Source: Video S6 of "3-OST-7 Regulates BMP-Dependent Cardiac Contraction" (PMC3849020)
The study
The authors use morpholinos to knock down 3-OST-7, an enzyme that adds a rare sulfate modification to heparan sulfate chains on cell surface and extracellular matrix proteoglycans, in zebrafish embryos, and test what it does in the developing heart.

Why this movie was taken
It is part of the tests of heart muscle physiology. Embryos were injected at the one-cell stage with the 3-OST-7 morpholino (MO1, translation-blocking) and grown to 48 hours post fertilization. The heart was then dissected out, incubated in the calcium indicator dye Fluo-4 (green, brighter when intracellular calcium rises) and imaged by high-speed confocal microscopy. Single panel: one explanted morphant heart, atrium on the left, ventricle on the right. A separate movie shows a heart from an embryo injected with a control morpholino. Frame interval and scale are not given, and no clock or scale bar is visible in the frames supplied.

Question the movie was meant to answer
Does intracellular calcium change over time in the atrium and ventricle of a 3-OST-7 morphant heart, and if so, with what pattern in space and time?

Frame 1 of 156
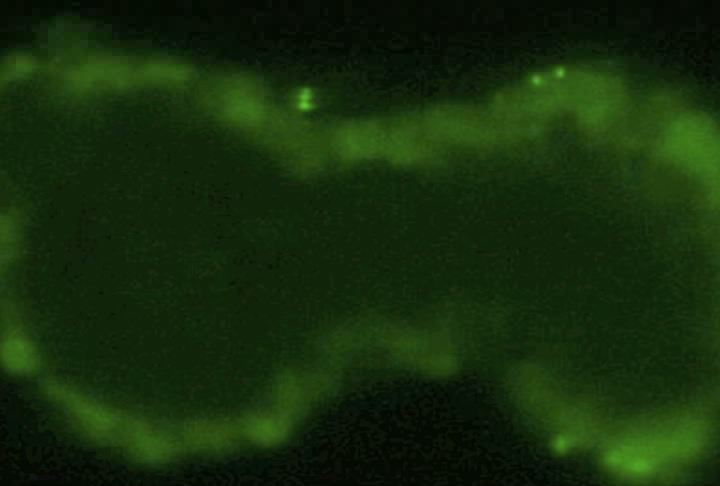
The heart here is a two-chambered tube, with an atrium that passes through the atrioventricular canal into a ventricle. At 48 hpf each chamber wall is a thin myocardial layer lined by endocardium, so this optical section shows both chambers as a dye-loaded rim around a dim, continuous lumen, pinched at the canal mainly by an infolding of one wall. The far ends of both chambers lie outside the field.

In a normal zebrafish heart, pacemaker cells at the atrial inflow start each beat. Depolarisation spreads through gap junctions across the atrium, slows at the canal, then sweeps the ventricle. At this age L-type calcium current itself starts the action potential (PMC4161048), and the calcium that enters, with some sarcoplasmic reticulum release, lets the sarcomeres shorten. Fluo-4 reports that calcium step, so the movie asks whether excitation still raises calcium, and in what order, after 3-OST-7 knockdown. Watching the wall can separately show whether calcium rises are followed by shortening.

The atrial rim is weak and patchy, with no bright front crossing it. The canal and ventricular walls are brighter, which could mean that excitation has already passed into them, or only that the tissue is thicker or holds more dye. One frame cannot show the phase of a cycle, or whether the heart is cycling at all.

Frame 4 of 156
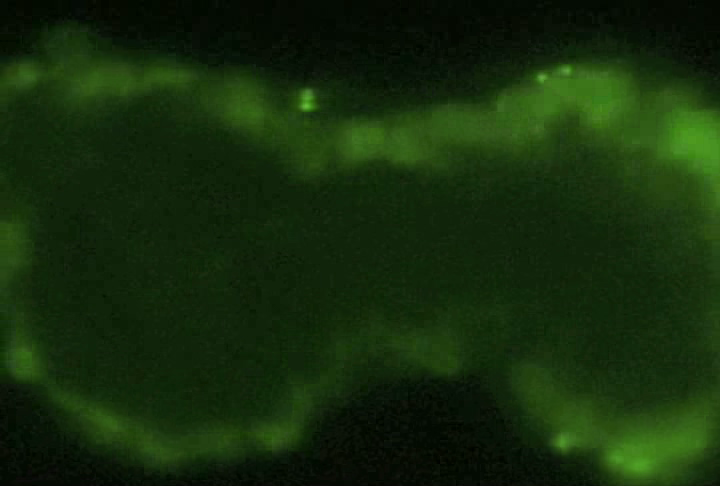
Calcium is rising in the ventricular myocardium while it falls in the atrium, so the morphant heart is not silent. Over these four frames Fluo-4 brightens steadily in the ventricular wall opposite the canal infolding, most strongly toward the far end, while the wall on the infolded side changes little. Most of the atrial rim dims. Between the chambers, the infolded canal wall is bright but already dimming, and the opposite canal wall rises only slightly before levelling off. These opposite trends argue against a global illumination change and suit one beat caught midway, with the atrium in recovery, the canal at or past its peak and the ventricle just activated. Atrial cells are probably clearing calcium through SERCA and sodium-calcium exchange while ventricular cells start their influx.

The two atrial walls move the same way, inward on one side and outward on the other, and the ventricular wall slides a little too. The atrium is therefore being carried or tugged as a whole more than squeezed. Tension from the activated canal or ventricle is a possible cause, and drift another. No clear ventricular contraction accompanies the calcium rise yet, and the ventricular wall brightens almost together, so no travelling front is resolved within it.

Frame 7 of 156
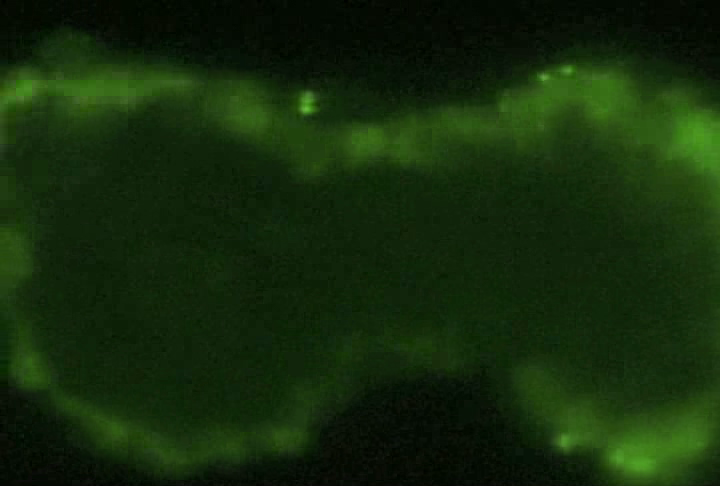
A new calcium transient appears to be starting in the atrium while ventricular calcium is still raised. Fluo-4 stays nearly level along the atrial wall opposite the canal infolding until the last frame. There, the stretch farthest from the ventricle brightens abruptly, along with the adjoining corner of the chamber, while the atrial wall nearer the canal and the infolded side stay dim. This fast, local onset fits cardiomyocytes depolarising together and opening L-type channels, probably near the pacemaker region, although the inflow cannot be identified here. Compression blocks make its exact edge uncertain, and one frame cannot yet show that it spreads.

The ventricle has passed its peak and has already lost about a third of its rise, so removal now outpaces entry. The infolded canal wall dims further, as expected if it was excited before the ventricle and recovers first. Small atrial wall shifts predate the new rise, so they are not its contraction, and the ventricle shows no clear shortening despite its raised calcium.

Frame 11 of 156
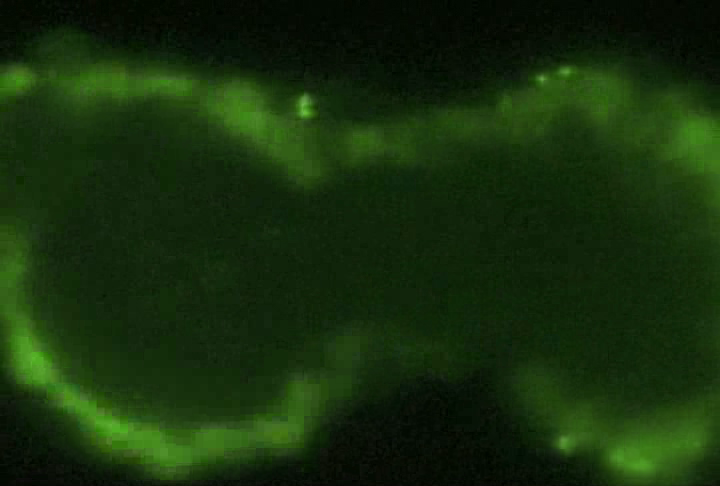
The atrium conducts a calcium transient from cell to cell toward the canal, which confirms that the local rise in the last note was the start of a spreading wave. Fluo-4 first brightens along the wall opposite the infolding, next in the far atrial wall and the canal-ward end of the first wall, then along the infolded-side wall, and finally at the atrial shoulder of the canal. Such ordered spread at nearly frame speed fits action potentials passing through gap junctions, with each cell's L-type influx following; diffusing calcium would be too slow. Atrial excitation and coupling therefore work in this morphant.

The upstroke takes one or two frames locally, while the first-activated wall is already dimming gradually, probably through SERCA and sodium-calcium exchange. The ventricle also keeps dimming slowly and shows no new rise, consistent with canal delay. Despite strong atrial calcium, the wall shows only small shifts and no clear inward squeeze, though shortening could still lag.

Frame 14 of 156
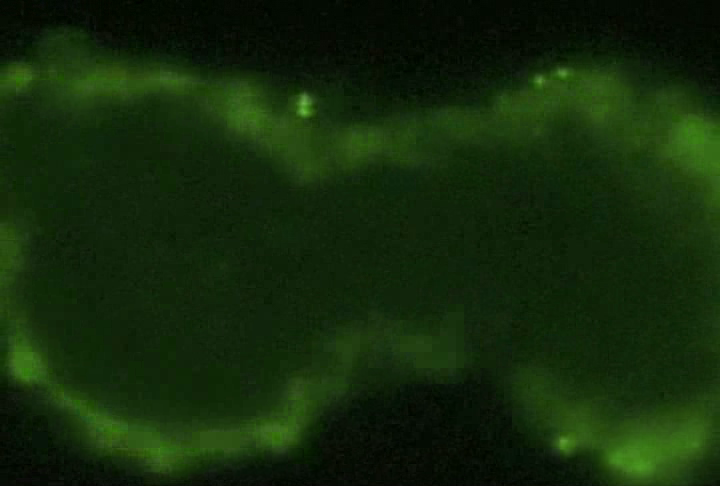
Excitation is now moving into the atrioventricular canal while the atrium behind it recovers. Fluo-4 falls over nearly the whole atrial wall, including the infolded side that was activated late. This decay takes several frames, against a one- or two-frame upstroke, as expected when calcium enters through channels that open together and is then removed by slower SERCA pumping and sodium-calcium exchange. One spot at the far end of the infolded-side wall stays bright, probably from more dye or tissue there.

Meanwhile the infolded canal wall brightens, first just past the atrial shoulder and then farther toward the ventricle, though compression exaggerates its leading edge. The front needs several frames for this short stretch, which suits the slow, weakly coupled conduction known from canal myocardium. The ventricle shows no clear new rise yet.

The atrium has now passed its calcium peak without an inward squeeze; its far wall drifts slightly outward. Any shortening that follows this transient is therefore very weak or later still.

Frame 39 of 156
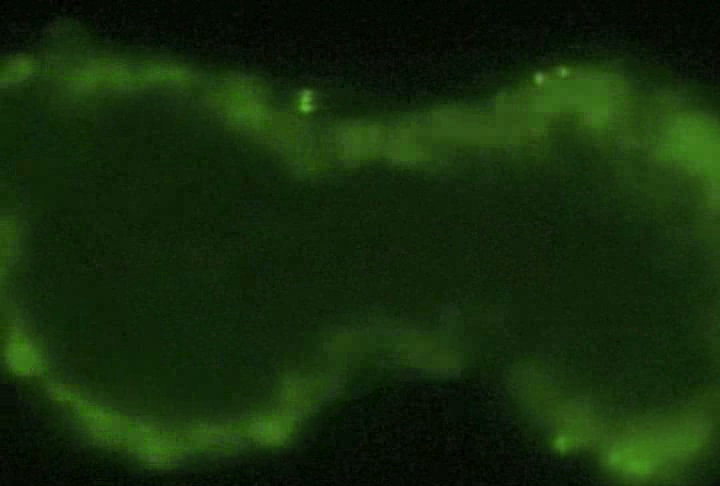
The atrium beats twice more in this stretch, but only one of those beats gets through the canal. First the ventricle answers the atrial wave of frame 7: after the infolded canal wall brightens at frame 14, the opposite canal wall follows near frame 18 and the ventricle near 19, about 12 frames after the atrial upstroke. Almost at once the atrium fires again, near frame 20, from the same starting region and along the same route. Fluo-4 rises as far as the atrial end of the canal near frame 23, but the ventricular half of the infolded wall keeps dimming and the ventricle gives no response. That wave arrived about 9 frames after those canal cells had last been excited, so they were probably still refractory.

The next atrial wave starts near frame 32. The distal canal has now rested for over 20 frames, and it responds within one frame of the canal entrance. The opposite canal wall and ventricle brighten by frame 39, only about 6 frames after the atrium. Pacemaking is stable, with beats about 12 to 13 frames apart, while canal conduction depends on recovery time.

Neither chamber visibly squeezes. The atrium shifts as a whole after the distal canal is excited, near frames 15 and 37, but not after the blocked wave.

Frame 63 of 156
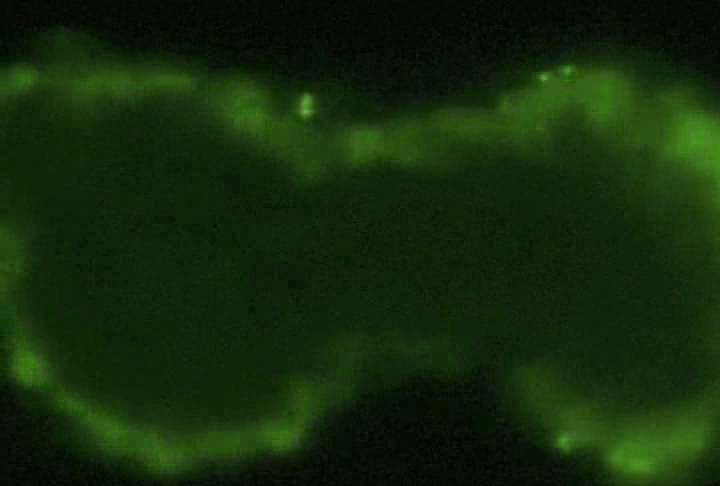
The canal now delays one beat by most of a cycle, so the ventricle and the next atrial wave rise almost together. The atrium fires near frame 43 from its usual region and reaches the canal entrance near 47. The distal infolded canal wall, excited only about 11 frames earlier, takes 6 more frames to respond, near frame 54, and the opposite canal wall and ventricle follow near 56 and 57. The ventricle thus answers about 14 frames after its own atrial wave, and roughly 2 frames after the following wave starts near frame 55. The canal rise looks too early for that newer wave because it belongs to the older one. A separate canal focus is possible, but its firing after the canal entrance, with the spread continuing into the ventricle, favours slow conduction.

The newer wave crosses the atrium and reaches the canal entrance near frame 59, only 5 or 6 frames after the distal canal was excited. By frame 63 the distal canal is dimming with no new rise, so this beat is probably blocked by refractory cells.

The ventricle holds raised calcium for several frames while its walls barely move. Neither chamber squeezes, so calcium cycling is visible without matching shortening, whether through a sarcomere defect or a contraction blocker.

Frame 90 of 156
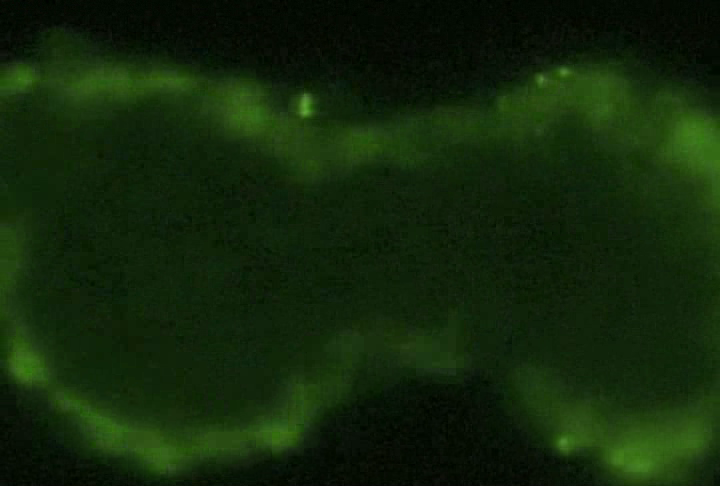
Canal conduction recovers after a dropped beat and then begins to slow again, while the atrium fires steadily. No canal or ventricular rise follows the atrial wave of frame 55 before the next wave starts near frame 69, so that beat was blocked. The wave of frame 69 meets a canal that has rested for about 18 frames. It spreads along the usual atrial route, the distal infolded canal wall responds about a frame after the canal entrance, near frame 73, and the ventricle rises near 77, about 8 frames after the atrium.

The atrium fires again near frame 83. Its wave enters the canal near 86, but the distal canal, excited about 12 frames earlier, needs 4 frames to respond and brightens near frame 90, about 7 frames after the atrial upstroke. The ventricle has been clearing calcium since its peak near frame 80 and has not risen again by frame 90. At the matching phase of the previous beat it was already rising, so this delay is longer. Shorter rest again goes with slower conduction, as expected of incompletely recovered canal cells.

Both chambers keep nearly fixed outlines through these calcium changes, again showing no matching contraction, although a contraction blocker could explain this.

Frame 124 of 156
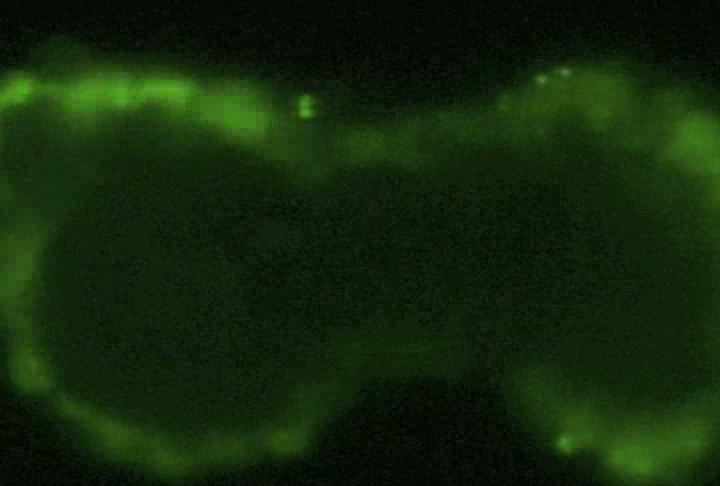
The canal delay grows over two beats and then one atrial beat fails to pass. The ventricle rises near frame 94, answering the atrial wave of frame 83 after about 12 frames. The atrium fires again near frame 96, and its wave reaches the canal entrance near 100. The distal infolded canal wall, excited only about 10 frames earlier, responds near frame 105, the opposite canal wall near 110 and the ventricle near 111, about 15 frames after the atrium. This ventricular transient is the weakest so far, perhaps because some ventricular cells have not recovered fully.

The atrium fires again near frame 110, so atrium and ventricle again brighten almost together although they belong to different beats. The newer wave stops after the canal entrance: the distal canal, excited about 8 frames before, keeps dimming, and the ventricle clears its calcium without another rise before the next atrial upstroke near frame 123. Delays of about 8, 12 and 15 frames followed by a dropped beat are a Wenckebach pattern, as expected when canal cells are excited before they recover.

The atrium shifts as a whole just after the distal canal responds, near frames 91 and 107, then stays in its other position during the dropped beat. Tugging by canal muscle is therefore more likely than atrial shortening; neither chamber squeezes strongly.

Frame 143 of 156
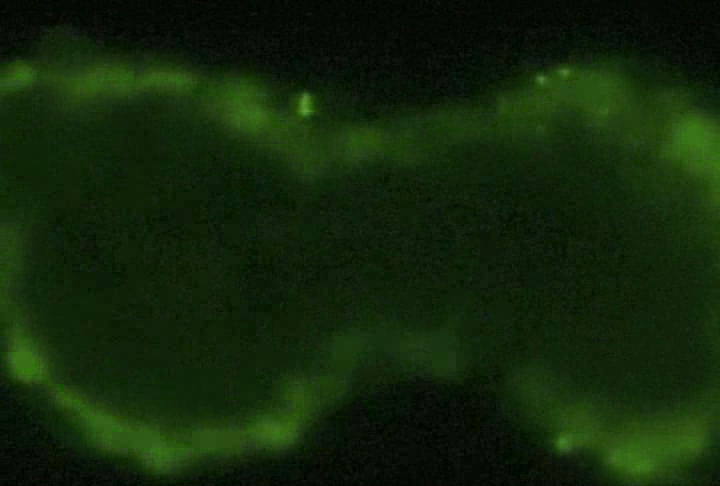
The rested canal conducts quickly again, and the following beat is already slower. After the atrial upstroke near frame 123, the distal infolded canal wall, unexcited for about 20 frames, responds within a frame of the canal entrance, near 126. The opposite canal wall rises near 128 and the ventricle near 129, about 7 frames after the atrium. The infolded canal wall then dims first, as the ventricle slowly clears calcium. The atrium fires again near frame 136, along its usual route. This wave reaches the canal entrance near 139 and the distal infolded wall near 142, a gap of between 2 and 3 frames. By frame 143 the opposite wall and ventricle remain lower than at the matching phase of the previous beat.

Excitation therefore enters the canal each time, and the variation arises within it, probably because cells excited 13 frames earlier have recovered less than cells rested for 20. A longer delay or a block would both fit, as the response may still come.

The whole atrium again shifts just after the distal canal brightens, near frames 127 and 143, and returns as the ventricle is activated. This motion follows canal and ventricular timing instead of the atrial upstroke. The ventricle barely changes outline through its calcium rise, again showing calcium cycling without matching contraction, unless a blocker was used.

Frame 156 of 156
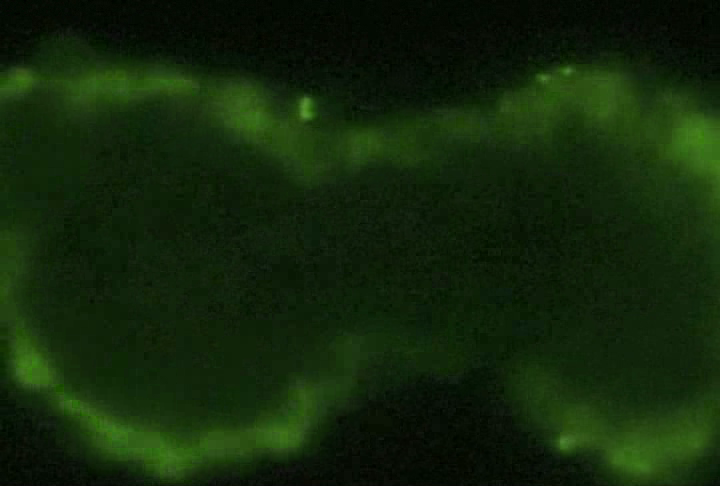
The ventricle does answer the atrial beat of frame 136, so that beat was delayed, not blocked. As atrial calcium falls, the canal wall opposite the infolding brightens near frame 146 and the ventricle near 147, about 11 frames after the atrial upstroke instead of 7 in the previous beat. The atrium fires again near frame 150, spreading from the opposite and far walls to the infolded side and reaching the canal entrance near 152. The distal canal has not responded by the last frame, so the fate of this beat is unknown.

The whole sequence now fits Wenckebach-type conduction. Delays run about 6, 14 and a drop, then 8, 12, 15 and a drop, then 7 and 11. Across the movie the distal canal responds within about a frame after more than 18 frames of rest, takes 3 to 6 frames after 10 to 13, and fails when reached within about 9. An independent ventricular rhythm would not predict this dependence on recovery.

Calcium cycling persists in both morphant chambers, and neither squeezes strongly. The explanted control heart also cycles calcium with nearly still walls, so weak motion here cannot be assigned to the knockdown. That control conducts every atrial beat to its ventricle.

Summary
Pacemaker-driven excitation raises calcium in atrial cardiomyocytes, spreads through the atrium, crosses the canal slowly and raises ventricular calcium. The atrium fires twelve times, near frames 7, 20, 32, 43, 55, 69, 83, 96, 110, 123, 136 and 150. Each local rise takes a frame or two and half of it is lost in two or three more. Intervals are 11–14 frames. Every wave begins at the corner and wall opposite the infolding and reaches the infolded side and canal entrance about three frames later.

The ventricle rises nine times, near frames 2, 19, 39, 57, 77, 94, 111, 129 and 147, about every 18 frames, and decays more slowly (half in about five frames). Each later rise follows the ventricular half of the infolded canal wall. The atrial beats at 20, 55 and 110 stop at the canal entrance; the last beat is unresolved. Atrium-to-ventricle delay runs 12, drop; 6, 14, drop; 8, 12, 15, drop; 7, 11 frames. Neither chamber squeezes strongly.

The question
Yes. Intracellular calcium rises and falls repeatedly in both chambers of this morphant heart. The atrium shows a regular, directional wave in all twelve beats. The ventricle follows through the canal, with a delay that lengthens until a beat is dropped, so that eight of eleven atrial beats with a known outcome are conducted. Spread within the ventricle is nearly simultaneous in the section, passing from canal to far end in one or two frames. Without a frame interval, rates and velocities are unknown, and those of the control cannot be compared. The explanted control heart shows the same atrium, canal, ventricle order, conducts every beat and also hardly moves. A 3-OST-7 morphant imaged with a genetic calcium reporter (Video S8) also conducts each of its three recorded waves. Calcium cycling thus survives knockdown; the dropped beats may belong to this one explant.

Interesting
1. Canal conduction is Wenckebach-like and depends on recovery. The distal canal responds within about a frame of the canal entrance after more than 18 frames of rest, takes 3–6 frames after 10–13, and fails within about 9. Confidence in the pattern is high; its cause is open. Slow conduction among canal cells is normal (PMC5747520), and atrioventricular block also appears in zebrafish whose hearts cannot contract after tnnt2a knockdown (PMC11118826). Dissection damage, dye, a contraction blocker or the morphant state could each add to it. Voltage mapping with atrial pacing, in morphants, controls and mRNA-rescued hearts, would test this.

2. Atrial movement probably reports weak canal contraction. The whole atrium shifts within about two frames after the distal canal is excited in all eight conducted beats, but 5–11 frames after its own upstroke, and returns as the ventricle activates. The shift is missing after dropped beats. The chamber itself narrows by only about one percent with each atrial wave, which brightness changes could mimic. Confidence is moderate, since timing alone links the shift to canal muscle. Brightfield tracking with and without a contraction blocker, and sarcomere staining, would test it.

3. The infolded-side ventricular wall cycles weakly. Next to the canal it brightens by about a tenth, slightly before the opposite wall, while farther along it changes by only a few percent. Excitation may enter the ventricle along this side, but light from the nearby canal, uneven dye or focus could mimic that; confidence is low. A ratiometric transgenic calcium sensor imaged through depth would separate these.

